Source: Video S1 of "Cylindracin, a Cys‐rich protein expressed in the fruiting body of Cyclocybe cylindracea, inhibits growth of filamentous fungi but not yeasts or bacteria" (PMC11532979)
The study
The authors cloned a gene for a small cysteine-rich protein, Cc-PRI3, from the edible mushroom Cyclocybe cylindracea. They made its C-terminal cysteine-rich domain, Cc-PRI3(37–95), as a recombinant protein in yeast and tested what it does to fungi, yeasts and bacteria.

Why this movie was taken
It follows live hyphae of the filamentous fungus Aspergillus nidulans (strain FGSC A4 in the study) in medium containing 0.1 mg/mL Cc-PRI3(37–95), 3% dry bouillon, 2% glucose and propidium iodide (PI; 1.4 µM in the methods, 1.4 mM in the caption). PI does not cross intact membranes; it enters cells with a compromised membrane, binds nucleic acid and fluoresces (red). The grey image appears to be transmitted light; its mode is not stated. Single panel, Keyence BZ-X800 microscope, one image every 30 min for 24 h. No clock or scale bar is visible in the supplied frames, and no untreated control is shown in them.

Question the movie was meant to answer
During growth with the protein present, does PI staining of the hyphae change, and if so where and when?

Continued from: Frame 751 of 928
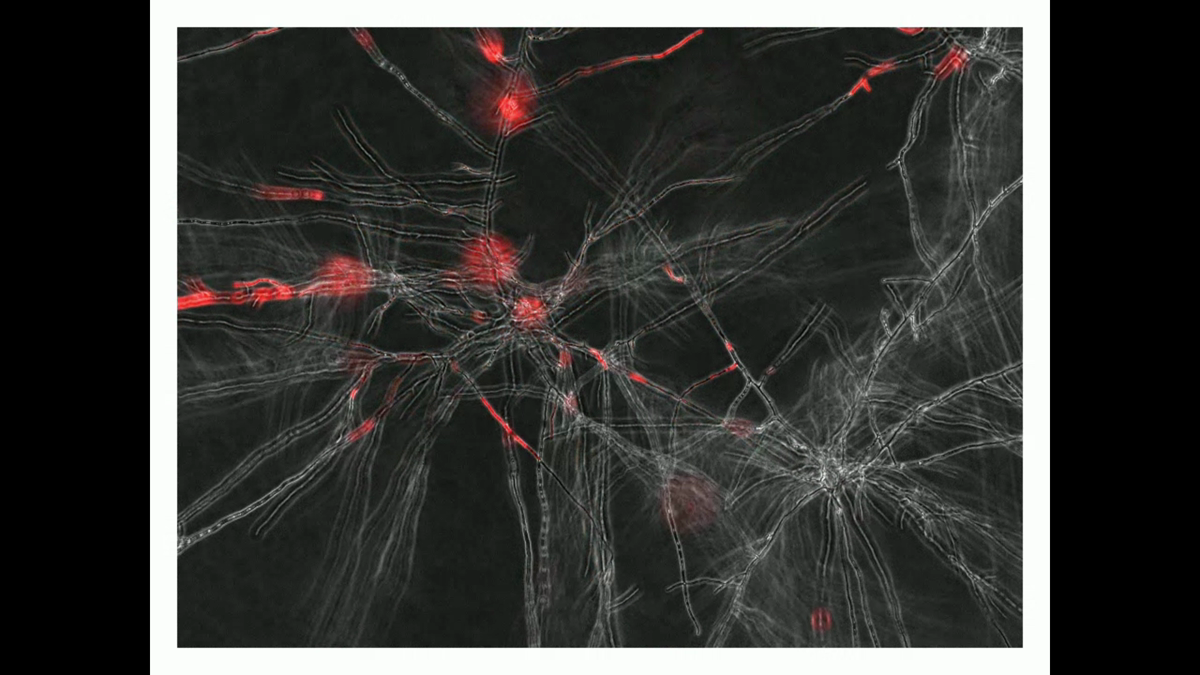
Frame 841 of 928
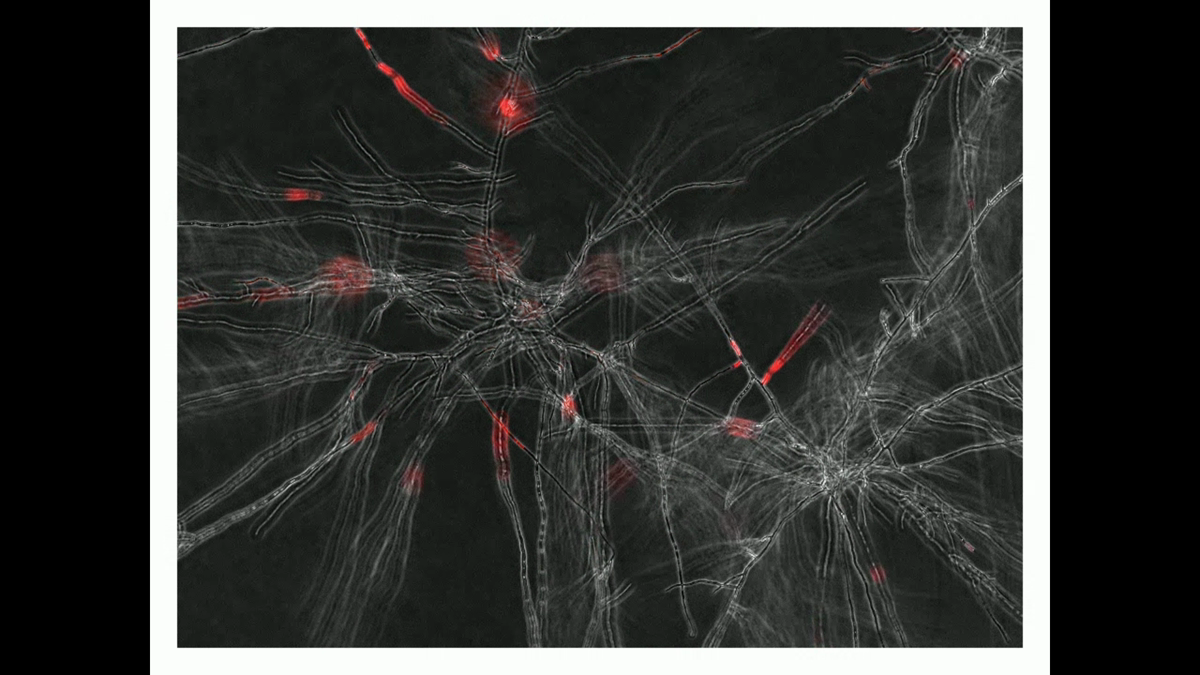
Membrane failure now picks off hyphae that had been spared, while the earliest failed regions lose their remaining PI. On the hypha joining the outer side of the upper trunk, the beaded stretch takes up PI next to an older stained segment, then at a separate spot nearer the trunk, and the gap fills last. This is another case of disorganised cytoplasm preceding permeability. A side branch on the long hypha leading to the lower-right core had shown only a faint spot near its base; over three images PI fills two basal segments, then the middle, then runs toward the free end. A narrow dark gap persists between the basal segments, so compartments may be failing in sequence across septa rather than filling from one breach.

New stain also marks hyphae below the left-hand core. On one hypha radiating from the lower-right core, a row of bright granules appears first and a short stretch stains one image later, the best sign yet of failure in that colony, although its core stays PI-negative and the earlier ring vanishes.

The last bright foci in the left-hand centre and thick outer bundle, already fading, now weaken strongly but keep their hyphal outlines. Strong new signal elsewhere favours nucleic-acid loss, though older segments may also have bleached longer.

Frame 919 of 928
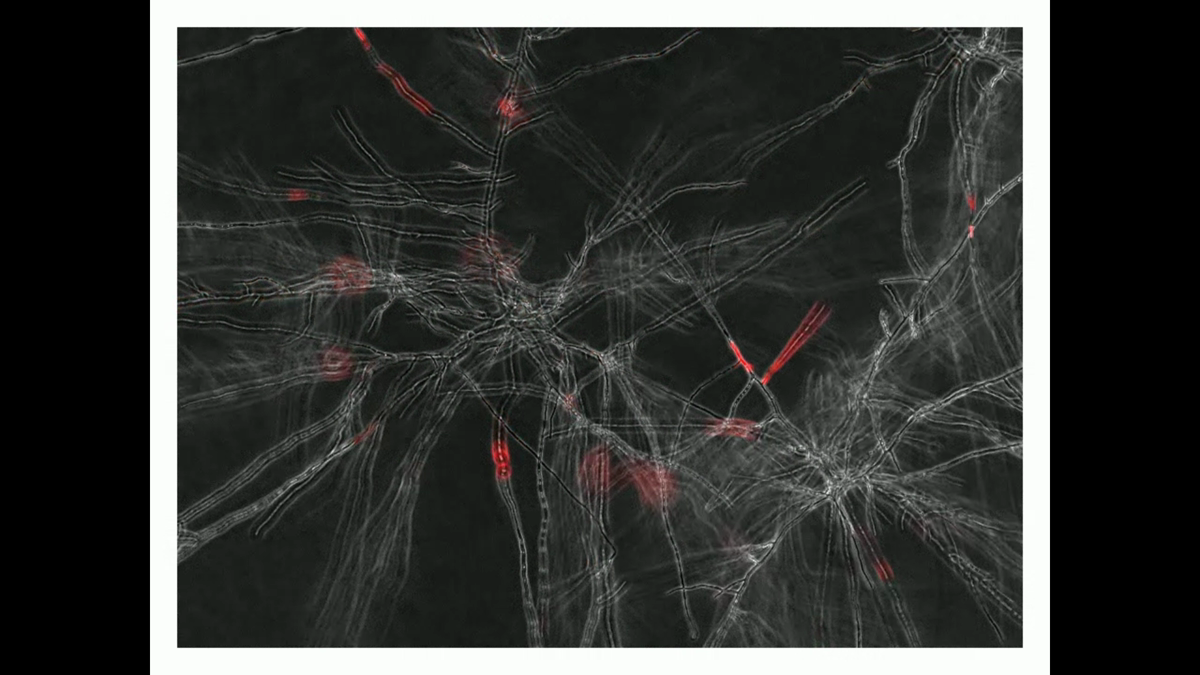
Membrane failure continues compartment by compartment to the end of the series, while older failed compartments go on losing PI. On the hypha leading to the lower-right core, the dark gap at a branch junction fills abruptly, joining two short stained segments, but PI still stops short of the neighbouring side branch. That boundary suggests a plugged septum. The upper-right colony gains one segment and then a second spot nearby, and two diffuse patches between the colonies probably mark out-of-focus cells.

The stained stretch on a hypha radiating from the lower-right core lengthens slightly, with faint PI nearer the core. A second radiating hypha stains along a thin line in one image and is dark in the next, so a failed cell may lose its signal within one interval, unless it merely crossed the focal plane. Both strengthen the case that this colony is failing late, although its core stays PI-negative.

On the thin hypha below the left-hand core, PI has vanished soon after its late uptake, while the hypha crossing it keeps bright stain in a shrinking segment. Such unequal loss suggests nucleic acid degrades or escapes at different rates, with focus possibly contributing. Emptied hyphae keep their outlines, and visible free tips still barely extend.

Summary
*Aspergillus nidulans* grows as walled tubes divided by septa, whose pores can be plugged by Woronin bodies after damage (PMC9882315), so a hypha can lose one compartment while others survive. The 928 frames show only 31 successive images, each held for about 30 frames. At the stated 30 min they span 15 h, not 24 h, so clock times are uncertain; those below assume 30 min, and would be 1.6 times longer if the images span 24 h. At the start, three interlaced mycelia showed no PI, and visible tips then barely extended. PI appeared at a few sites inside the left-hand colony by frame 121 (2 h; a faint point one image earlier). Failure accelerated from frame 211 (3.5 h), filled that colony's interior and reached its long hyphae by frames 271–301 (4.5–5 h). New PI usually appeared as separate segments, often with dark stretches toward the core, so compartments probably failed independently, though some neighbours followed in sequence. The upper-right core stained early, dimmed, then brightened as its outer hyphae joined by frame 391 (6.5 h). Loss of PI was visible in the left-hand centre by frame 421 (7 h); total stained area peaked at frames 481–511 (8–8.5 h), and loss outpaced gain from frame 541 (9 h). By the last image about 5% of the peak area remained, and most failed hyphae were dark outlines. The lower-right colony's core showed only a transient blurred signal, probably a neighbouring hypha.

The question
Yes, PI staining changed: absent in frame 1, local by frame 121, extensive by frames 301–451, maximal at 481–511, falling from 541 and sparse by 919. It began in the left-hand colony's old interior, then appeared in side branches, long hyphae and some tips. The upper-right colony stained less. The lower-right showed late, limited signs, although a long stained hypha joining it to the upper trunk could belong to either colony. The movie answers where, and the order, clearly to within one image, apart from out-of-focus cells; the hours depend on the true interval. It answers only partly what the change means: without an untreated control, it cannot show that Cc-PRI3(37–95), rather than ageing, PI exposure or culture conditions, caused membrane failure.

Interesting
1. Growth seemed stalled before permeabilisation. The long hypha in open medium kept its tip in place from frame 1 onward, and several compartments became beaded before PI entered, including one in the lower-right colony. The protein might stop growth or disturb cytoplasm first; other work describes what appears to be the same domain as inhibiting hyphal growth (PMC11946224). Confidence is moderate for the order, low for the cause. Test: faster imaging of a tip-vesicle marker and a vacuole dye, with and without protein.

2. Colonies sharing the medium failed very differently. Age, physiological state, local protein binding or depth could set vulnerability. Confidence is high for the visible difference, low for its cause; only three colonies are visible. Test: labelled protein, reported to stay active against *A. nidulans* (PMC11946224), on many spaced colonies of known age, imaged in three dimensions.

3. Failed hyphae lost PI but kept their outlines, so late staining underestimates cumulative death. One stretch below the left-hand core gained and lost its stain within about four images, whereas the long hypha in open medium took about twelve, so uniform bleaching is not enough. Nucleic acid may degrade or leak at different rates; bleaching, focus and overlapping cells may contribute. Confidence is high for the loss, moderate for nucleic-acid loss. Test: a histone–fluorescent protein strain, PI re-addition, and heat-killed hyphae as a bleaching control.

